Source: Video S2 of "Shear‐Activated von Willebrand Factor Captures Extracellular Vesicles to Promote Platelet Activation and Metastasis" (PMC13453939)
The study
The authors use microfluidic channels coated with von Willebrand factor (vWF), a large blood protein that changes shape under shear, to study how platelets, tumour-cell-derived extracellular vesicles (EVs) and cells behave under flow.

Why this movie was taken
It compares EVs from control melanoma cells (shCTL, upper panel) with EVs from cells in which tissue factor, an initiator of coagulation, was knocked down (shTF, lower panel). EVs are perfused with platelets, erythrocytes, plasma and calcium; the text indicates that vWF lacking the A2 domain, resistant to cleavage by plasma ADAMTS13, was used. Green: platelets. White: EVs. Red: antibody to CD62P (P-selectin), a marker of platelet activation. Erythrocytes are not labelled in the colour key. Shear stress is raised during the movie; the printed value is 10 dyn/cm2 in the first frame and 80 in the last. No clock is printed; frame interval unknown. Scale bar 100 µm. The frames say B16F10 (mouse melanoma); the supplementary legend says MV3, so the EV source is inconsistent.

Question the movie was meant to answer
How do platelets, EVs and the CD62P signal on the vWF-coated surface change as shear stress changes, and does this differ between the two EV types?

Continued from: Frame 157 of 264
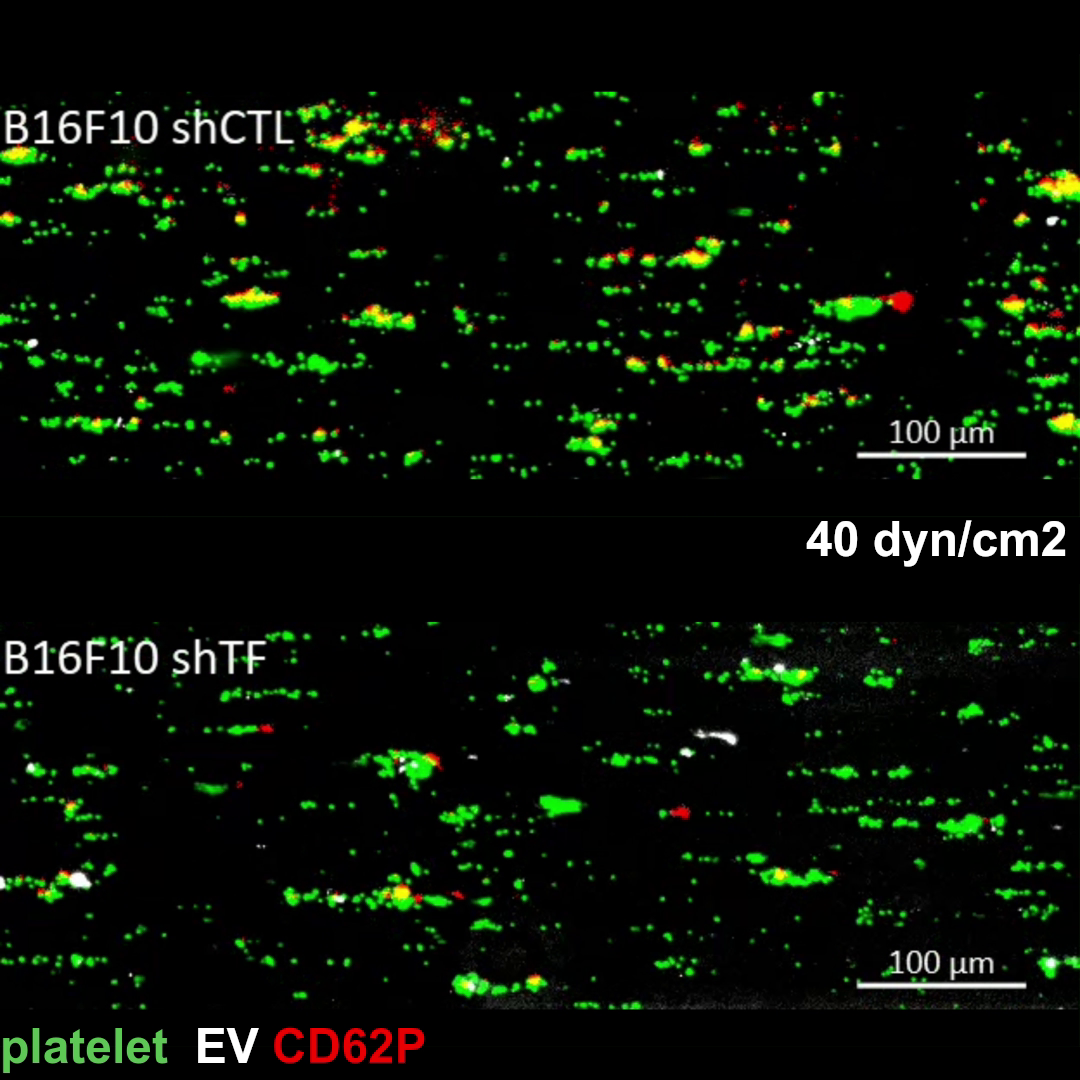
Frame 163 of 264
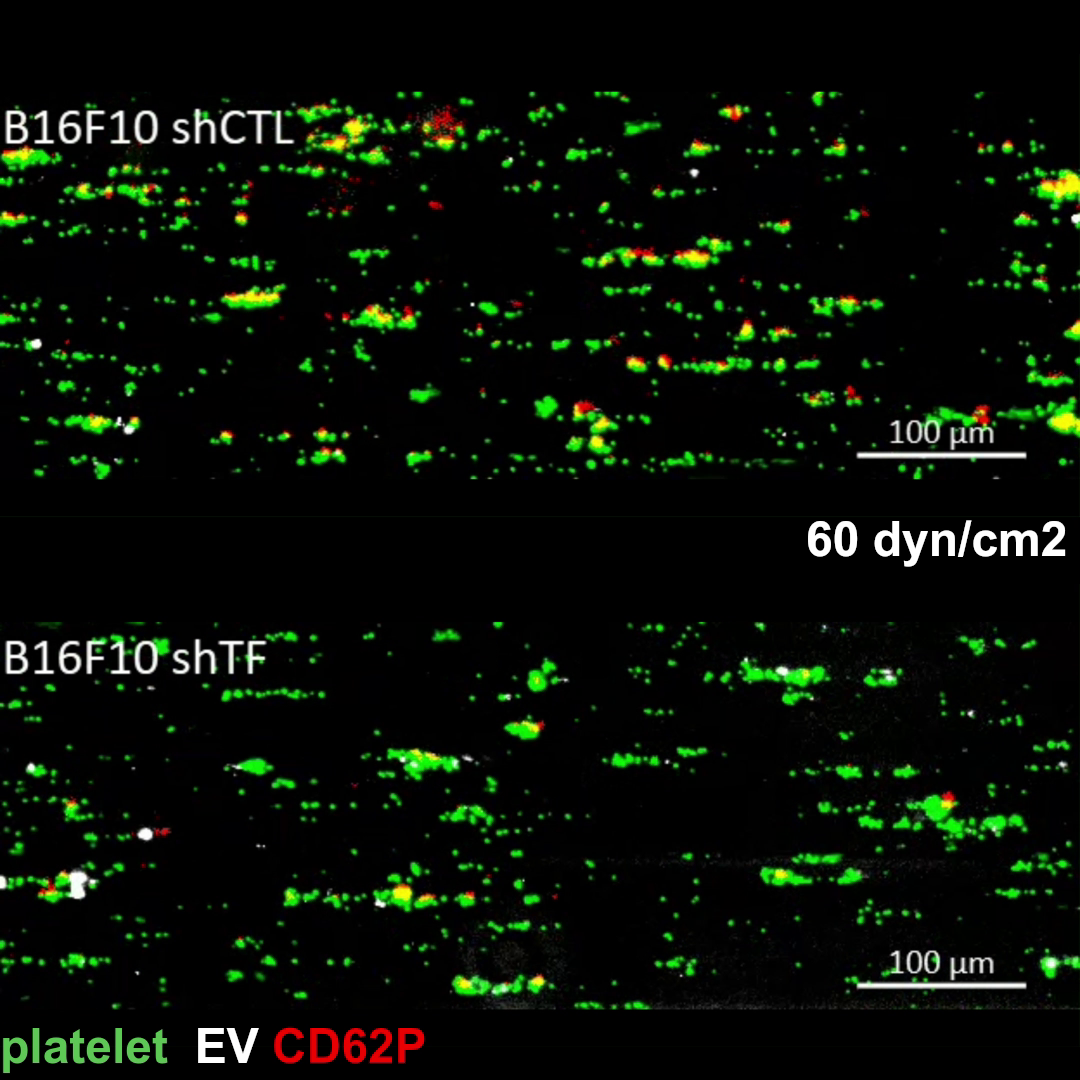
Raising shear from 40 to 60 dyn/cm2 does not clear either surface. Only one new image follows the change, so losses cannot be dated to the new shear. With shCTL EVs, several compact CD62P-positive clusters hold, probably because integrin bonds share the drag, while thinner platelet rows lose members and a CD62P-positive group near the outlet end disappears. The aggregate seen passing earlier is gone, and another CD62P-positive one reaches that end.

With shTF EVs, the stretched EV signal has gone, so any re-tethering was brief. The large EV-bearing cluster lengthens, with EV signal now at its downstream edge, as if its contents slid or were exchanged. Activation continues: one small platelet group gains CD62P-positive material and an arriving aggregate reaches an adherent cluster. The inlet-side EV persists and probably gains a neighbour; another EV appears beside platelets. One EV lies next to CD62P without an obvious platelet, perhaps an effect of movement between exposures.

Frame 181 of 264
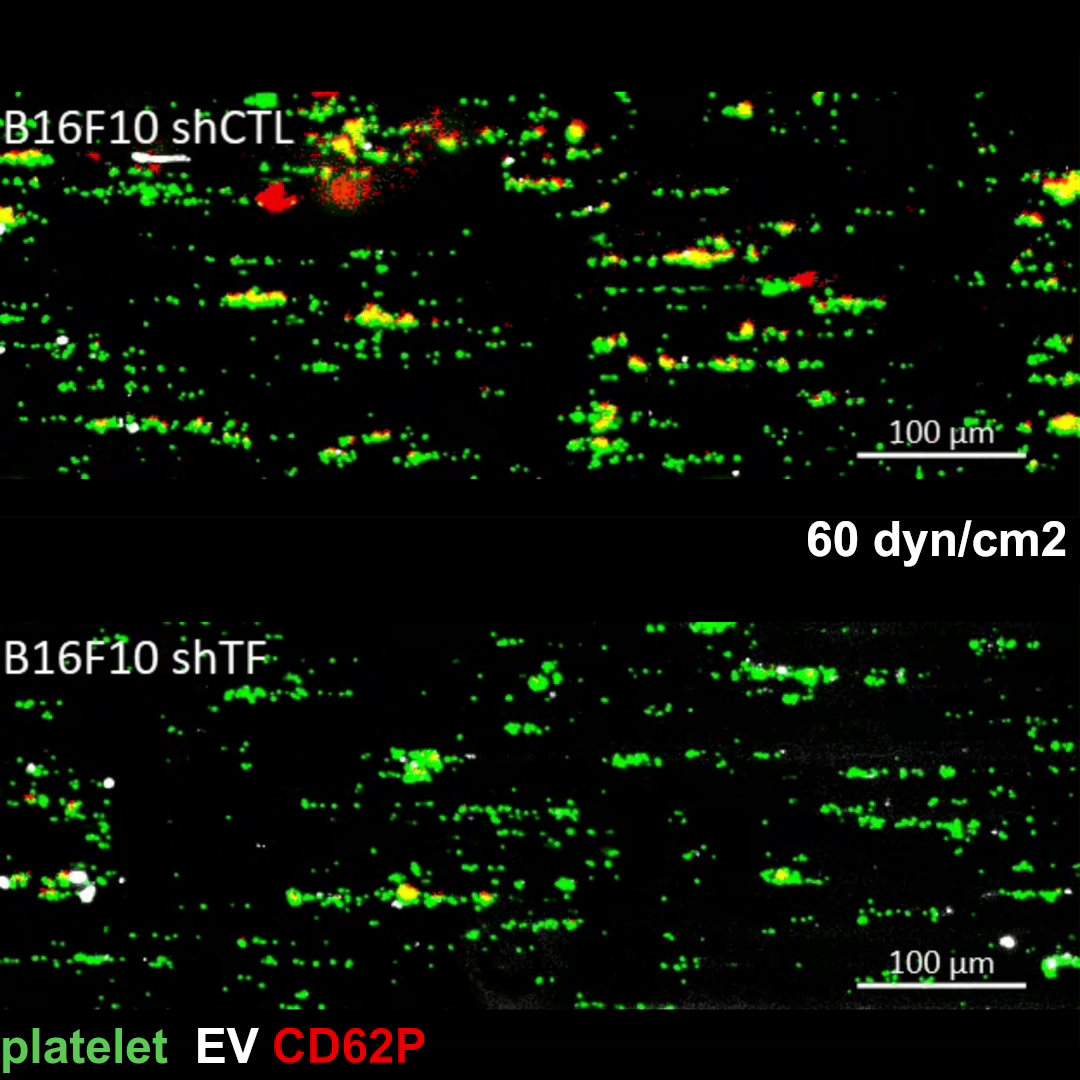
At a steady 60 dyn/cm2, the two surfaces diverge mainly in which activated platelets stay. With shCTL EVs, compact CD62P-positive clusters hold mid-channel, and one probably captures an incoming aggregate, gaining CD62P-positive platelets that remain. A new CD62P-positive row also settles, while scattered single platelets nearby thin out. Near the inlet, a grainy CD62P patch strengthens as its centre shifts about 11 µm downstream, with faint diffuse platelet signal beneath it; this could be a thrombus out of focus and creeping.

With shTF EVs, the arriving aggregate loosens, then leaves. The twin compact clusters in the lower channel lose visible CD62P before most of their platelets go, suggesting that activated members detached first. A few CD62P-positive clusters persist.

EVs crawl rather than simply stick or release: one shCTL EV creeps about 16 µm and one newly arrived shTF EV about 20 µm, without an obvious large platelet partner. Repeated bond exchange or a yielding vWF strand could explain this. Another shTF EV arrests alone near the outlet, while the inlet-side EVs hold. A stretched shCTL EV signal is probably an EV in transit.

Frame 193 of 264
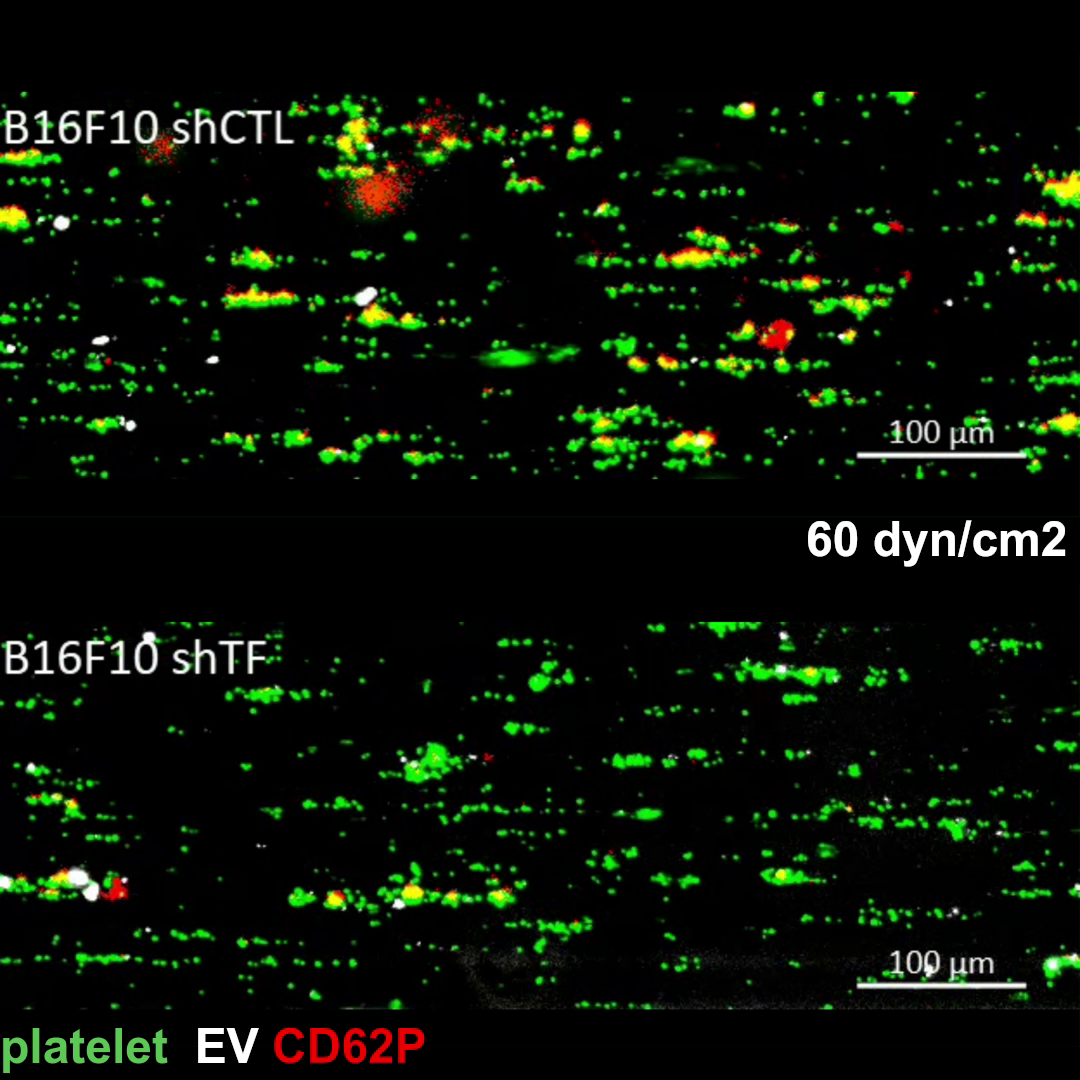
At an unchanged 60 dyn/cm2, EVs and activated platelets stay mobile on the surface, slipping downstream without fully releasing. With shCTL EVs, a large EV arrives, creeps about 15 µm and comes to lie against a compact CD62P-positive cluster; another EV nearer the inlet creeps about 20 µm. A third holds while platelets around it leave, so losing neighbours need not free an EV. The grainy CD62P patch creeps about another 19 µm together with its platelet haze, which makes a loosely held, out-of-focus thrombus more likely than antibody debris.

Compact shCTL clusters persist, and CD62P-positive clusters appear beside one and near the opposite channel edge, replacing transient aggregates. A blurred platelet mass carries no CD62P on it, but a large CD62P signal with almost no platelets lies roughly 130–160 µm downstream on nearly the same line. The two may be one fast activated aggregate caught in successive exposures, so aggregation without P-selectin is not shown.

With shTF EVs, the solitary outlet EV is lost, and an inlet EV creeps before disappearing. The clumped inlet EVs remain; a CD62P-positive aggregate reaches them, and the EV-bearing platelet row gains CD62P. Knockdown still leaves sparser activation, not none.

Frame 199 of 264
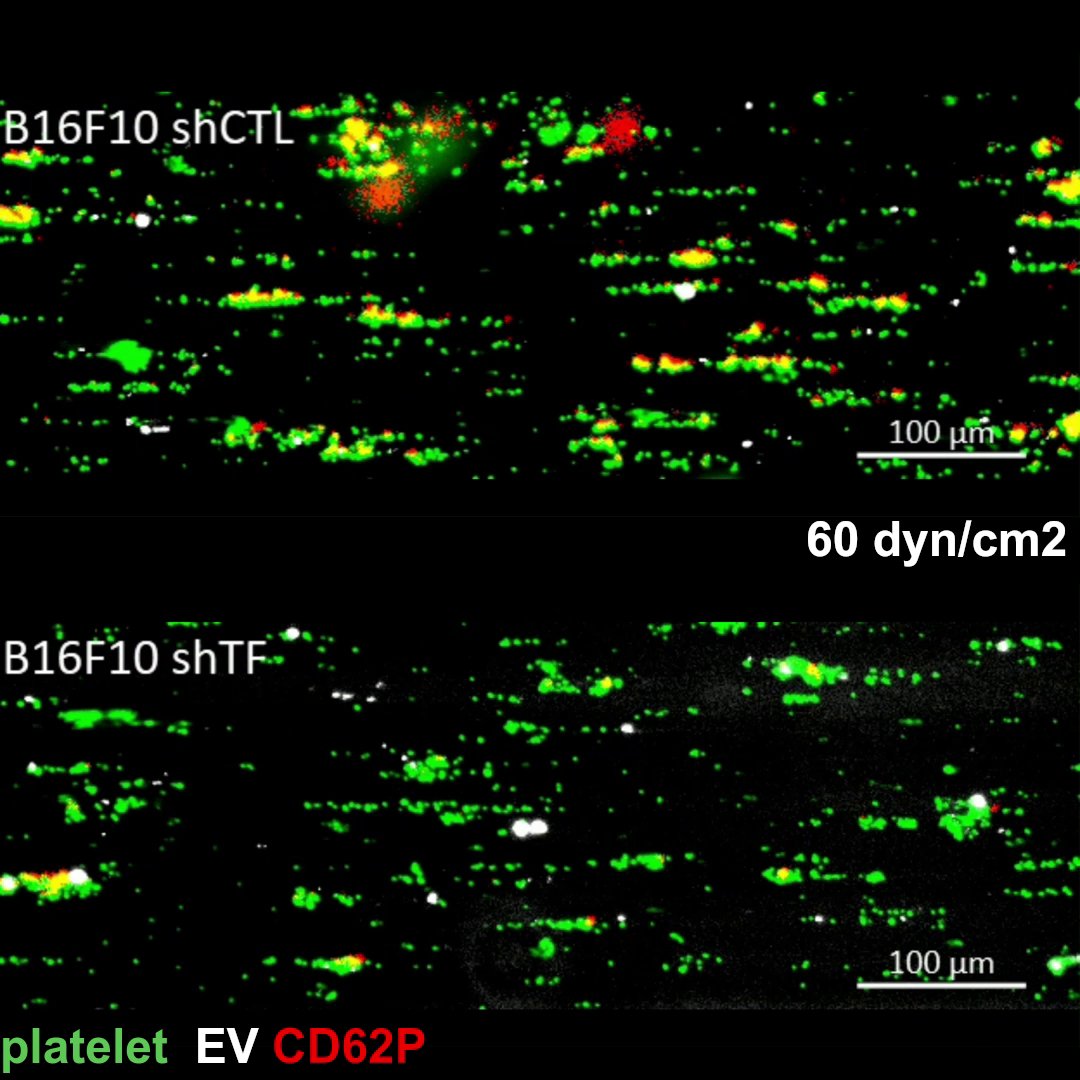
Capture and release now favour EV gain on the shTF surface, while the shCTL surface still keeps more activated platelets. The whole reshuffle comes in one image update that displaces nearly half of the shTF platelet signal and a third of the shCTL signal, so the recording probably has a gap here and paths across it are uncertain.

With shTF EVs, the mid-channel row loses most of its CD62P-positive clusters. A smaller CD62P-positive cluster appears near the lower channel edge, and another spot still holds. The inlet-side group loses one EV but thickens by nearly half into a solid CD62P-positive platelet mass, probably taking in the aggregate that had reached it. Several bright EVs appear elsewhere, some beside platelets and one arriving with a platelet mass; a bright pair lies without obvious platelets. Away from the inlet, EV accumulation therefore does not track CD62P.

With shCTL EVs, several compact CD62P-positive clusters hold and one row probably gains activated platelets, but two others go. The large EV leaves its cluster while the cluster stays, so contact did not secure it; a similar EV now sits in a row about 190 µm downstream, perhaps the same one. Diffuse platelet signal beside the grainy CD62P patches pairs with another grainy CD62P patch about 105 µm farther along, probably one out-of-focus aggregate in transit.

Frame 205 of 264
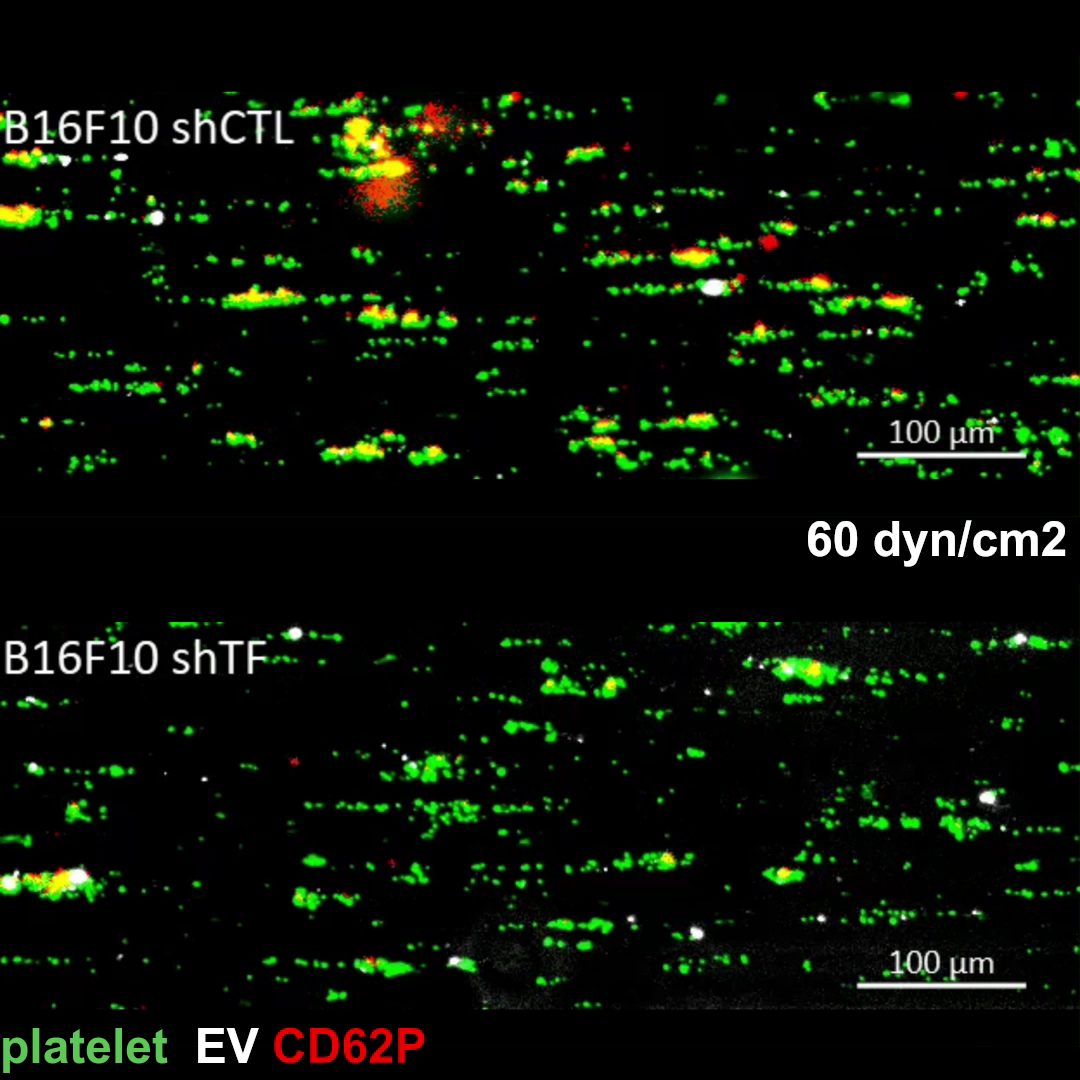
At an unchanged 60 dyn/cm2, EVs and platelet clusters exchange without net clearance, again within one image update. With shCTL EVs, the large EV creeps about 17 µm along its platelet row and another about 8 µm, so their hold yields while still resisting release. Compact CD62P-positive clusters mid-channel persist, but the long CD62P-positive row below them is mostly lost, leaving scattered platelets. A row nearby gains CD62P, by capture or local degranulation. The inlet-side platelet mass without CD62P disappears, probably in transit.

With shTF EVs, the bright pair without obvious platelets vanishes, so some of the recent gain was transient. Another EV creeps about 6 µm as platelets beneath it thin out, while the clumped inlet EVs hold. A few CD62P-positive clusters persist; one row gains CD62P and another loses it.

The diffuse shCTL platelet signal and the grainy CD62P patch ahead of it have gone together, as expected of one passing aggregate. The inlet-side grainy patch stays almost where it was, and the CD62P-positive cluster along its edge grows, probably by catching activated platelets.

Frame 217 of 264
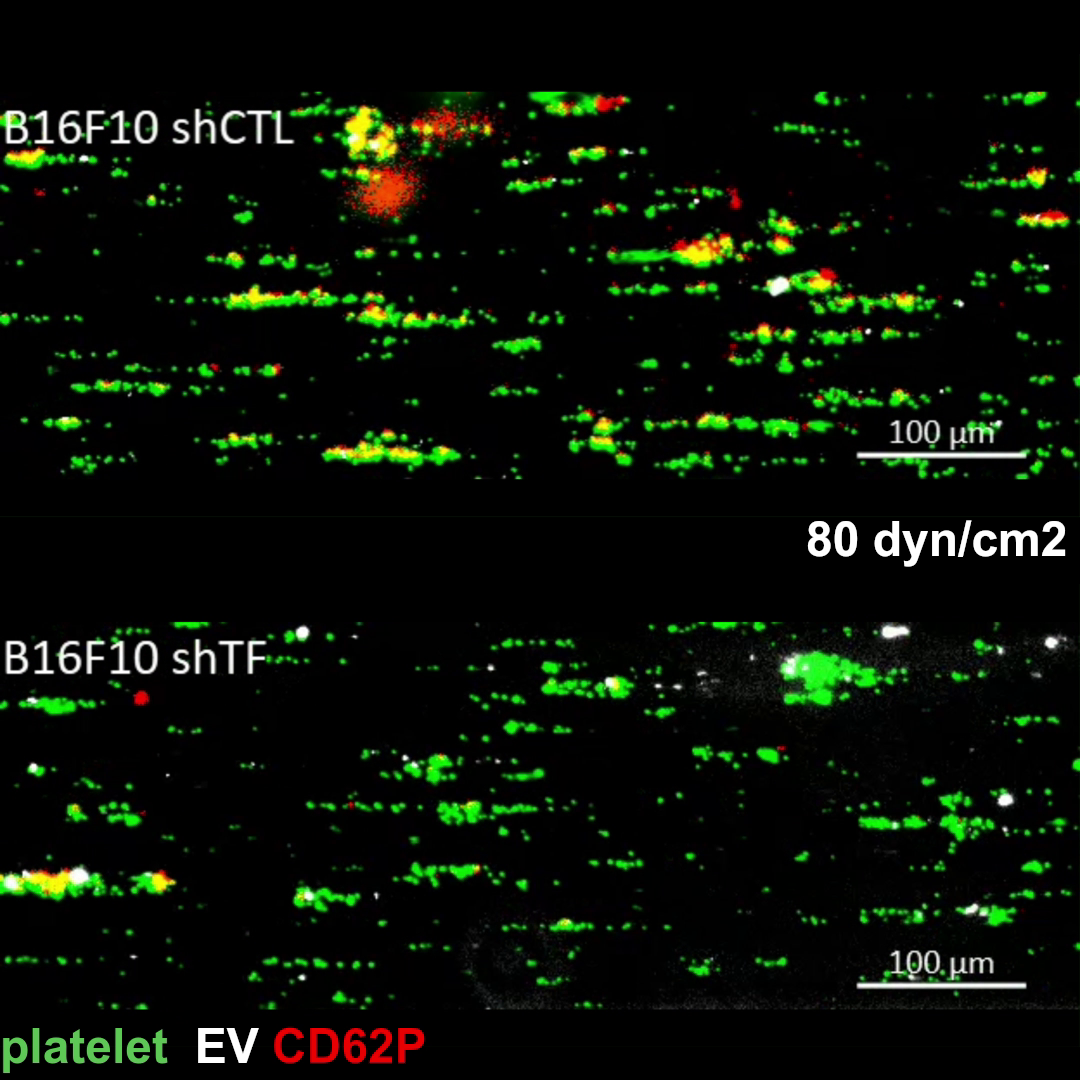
Raising shear from 60 to 80 dyn/cm2 makes attachments slide and break but clears neither surface; only one new image follows the rise, so its losses cannot be timed to the new shear. With shCTL EVs, the large EV appears as a close pair, then one body, about 38 µm farther downstream against a CD62P-positive cluster; a companion may have joined and left, or a clump loosened. Nearer the inlet, a CD62P-positive cluster loses that signal while a thin platelet strand links it to a creeping EV, perhaps along stretched vWF; all three later disappear. One mid-channel cluster probably catches a CD62P-positive aggregate, while another spreads into a flow-aligned row.

With shTF EVs, CD62P-positive platelets settle beside the inlet-side EVs, but two other CD62P-positive clusters go. The large EV-bearing cluster gains about a third in platelet signal as most of its visible CD62P disappears. Platelets without P-selectin may have joined it, but its activated core could also have been pulled away between successive exposures, so the two signals need not have truly diverged. Two EVs slip about 10–20 µm, others leave and another arrives, so EV attachment still yields without strong tissue factor.

